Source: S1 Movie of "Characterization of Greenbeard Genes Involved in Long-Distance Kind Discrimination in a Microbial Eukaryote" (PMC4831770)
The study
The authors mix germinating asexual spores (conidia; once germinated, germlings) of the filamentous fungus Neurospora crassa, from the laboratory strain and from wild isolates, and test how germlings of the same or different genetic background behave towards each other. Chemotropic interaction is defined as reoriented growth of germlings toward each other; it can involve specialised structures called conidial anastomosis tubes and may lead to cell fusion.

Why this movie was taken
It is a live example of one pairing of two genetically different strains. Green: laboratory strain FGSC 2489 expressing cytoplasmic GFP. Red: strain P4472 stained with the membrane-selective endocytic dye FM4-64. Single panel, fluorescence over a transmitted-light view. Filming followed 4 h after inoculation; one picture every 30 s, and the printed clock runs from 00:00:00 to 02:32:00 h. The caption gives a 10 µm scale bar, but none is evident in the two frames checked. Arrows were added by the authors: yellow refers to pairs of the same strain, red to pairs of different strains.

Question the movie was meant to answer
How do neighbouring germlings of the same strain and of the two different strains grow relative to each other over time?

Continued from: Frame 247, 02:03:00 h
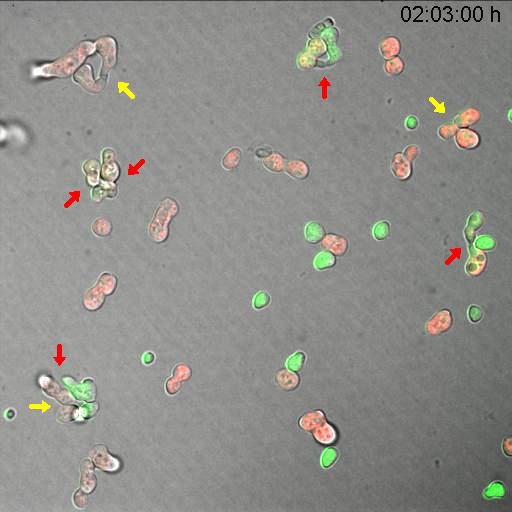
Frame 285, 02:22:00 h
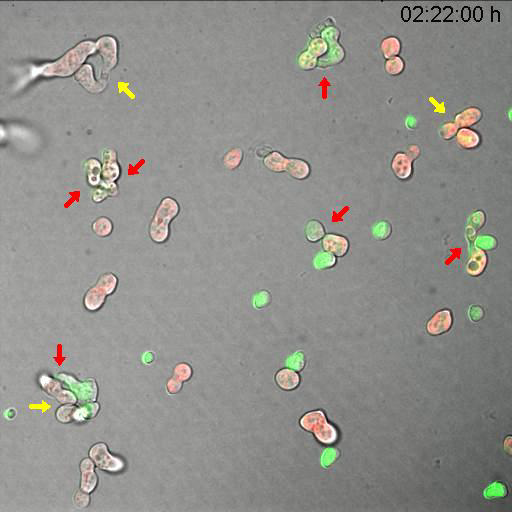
A fourth mixed group has now fused. In the central cluster, the round upper FGSC 2489 cell lost almost half its GFP between 02:10:00 and 02:11:00, while the P4472 cell beside it rose to nearly the same level, as expected if a pore opened and soluble protein evened out between them within a minute. The lower FGSC 2489 cell touching the same P4472 cell stays bright, so bleaching is unlikely and each contact opens separately. The donor never formed a visible tube, so lacking one does not make a conidium unable to fuse.

In the marked cluster with stacked FGSC 2489 cells, the FGSC 2489 lobe has lengthened into a tube along the P4472 germling. This could be attraction, but no GFP has crossed. The steering P4472 group's outward tip grows faster now, out of focus, and bends toward the side where the blurred tip of an unidentified cell has been entering the field. They may be homing, but neither tip is resolved.

Rounded vacuole-like spaces have enlarged in the bean-shaped pair and the oldest fused trio, but large ones also occur in unfused P4472 cells and outlines hold, so early incompatibility stress remains only a possibility. Isolated FGSC 2489 conidia remain tubeless.

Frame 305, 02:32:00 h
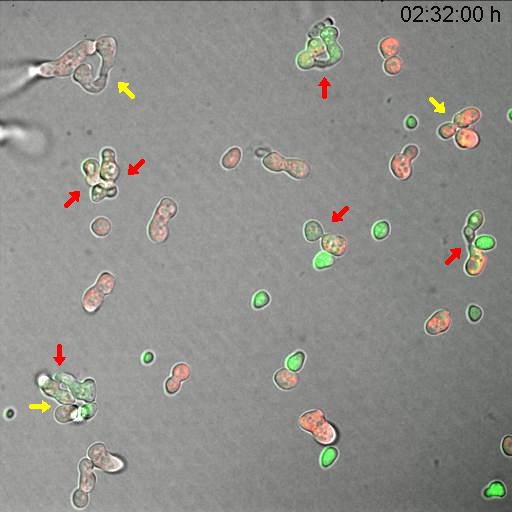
A fifth mixed group has now fused: in the marked cluster with the stacked FGSC 2489 cells, the upper FGSC 2489 cell lost about half its GFP between about 02:23:30 and 02:25:30 while the P4472 germling beside it gained a patchy GFP signal. Focus shifted later in the interval, but the lower FGSC 2489 cell and isolated conidia stay bright, so cytoplasm mixing through a new pore fits better. This follows the FGSC 2489 lobe's extension along the germling, making attraction more plausible.

In the group fused around 02:01, a narrow tube now clearly links the lower P4472 lobe to its partner's base, probably the earlier bump from P4472 and the fusion route. The steering P4472 partners again look like one curved tube, but mixing there remains untestable.

The large vacuole-like space in the bean-shaped P4472 cell persists through the focus change, and one fused trio cell still shows a big hollow. Unfused P4472 cells also contain large ones, so ordinary vacuole growth explains them at least as well as stress; all fused groups keep their outlines. The strains therefore fuse readily when adjacent or a short gap apart, but isolated FGSC 2489 conidia never formed tubes, leaving long-range homing between strains untested.

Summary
Germlings grow by adding wall and membrane at a polarised tip. In other *N. crassa* work, paired tips signal in alternation, steer together and fuse [PMC6455062]. Here, tips of two P4472 germlings bent toward each other by 00:19:30 and met or nearly met by about 00:31:30, but without a cytoplasmic marker their fusion could not be tested.

Between strains, GFP loss from FGSC 2489 with gain in P4472 reported cytoplasmic mixing in five groups:
- one trio, in two steps, from about 00:32:00 and 00:35:00
- the bean-shaped P4472 cell and its elongated partner, from about 01:05:30
- the two-lobed pair, 02:01:00–02:02:00
- the central cluster, 02:10:00–02:11:00
- the cluster with stacked FGSC 2489 cells, about 02:23:30–02:25:30

Most of the transfer took one to a few minutes, but contact could precede it by more than an hour, probably for signalling, adhesion and wall breakdown. Fused cells kept their outlines. Isolated FGSC 2489 conidia never formed tubes.

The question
The movie answers this for near neighbours. Genetic difference did not prevent interaction: P4472 tips steered toward their own strain (00:00:00 versus 00:31:30), and mixed neighbours also extended toward each other and fused (01:02:00, 02:01:30, 02:32:00). Three pairs support attraction between strains. The bean-shaped cell and its partner closed a gap of about two thirds of a conidium's width by about 00:40:00 before fusing. P4472 in the two-lobed pair grew a side bump across to FGSC 2489. An FGSC 2489 lobe grew along a P4472 germling before GFP mixing.

In the authors' companion movie with JW161, FGSC 2489 cells lying against JW161 did not visibly pass GFP to it in over two and a half hours, so contact between unlike strains does not always lead to mixing.

The distances here were short, so crowding may contribute. Well-separated cells did not clearly home on either strain, FGSC 2489 pairs gave no clear test, and one field cannot measure preference.

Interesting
1. Contact alone does not open a pore. The oval FGSC 2489 cell beside the bean-shaped pair and the lower cell of the central cluster stayed bright, and the two-lobed pair fused about ten minutes after a new bump bridged it, although its upper lobes had touched for two hours. Fusion may need an activated tip or a partner in a matching state. Moderately sure; image tagged MAK-2, SO and a wall marker at both kinds of contact.

2. The pair seems to pass each step known to block unlike cells: *doc* genes limit attraction, *cwr* genes wall breakdown, and *plp-1/sec-9* or *rcd-1* trigger death after fusion [PMC8092235]. Fused strains showed no obvious collapse, in the first trio for nearly two hours. Vacuole-like spaces enlarged in fused cells, but large ones also occurred in unfused P4472. Fairly sure of intact outlines, unsure of viability; genotype these loci, add a death dye and film longer.

3. Directed outgrowths appeared mainly in clusters, while isolated conidia of both strains stayed almost tubeless. Neighbours may promote tube formation, although clustered cells were often larger and perhaps further along in germination. Low confidence; compare size-matched conidia at controlled spacing, with signalling mutants such as Δ*so* as neighbours.

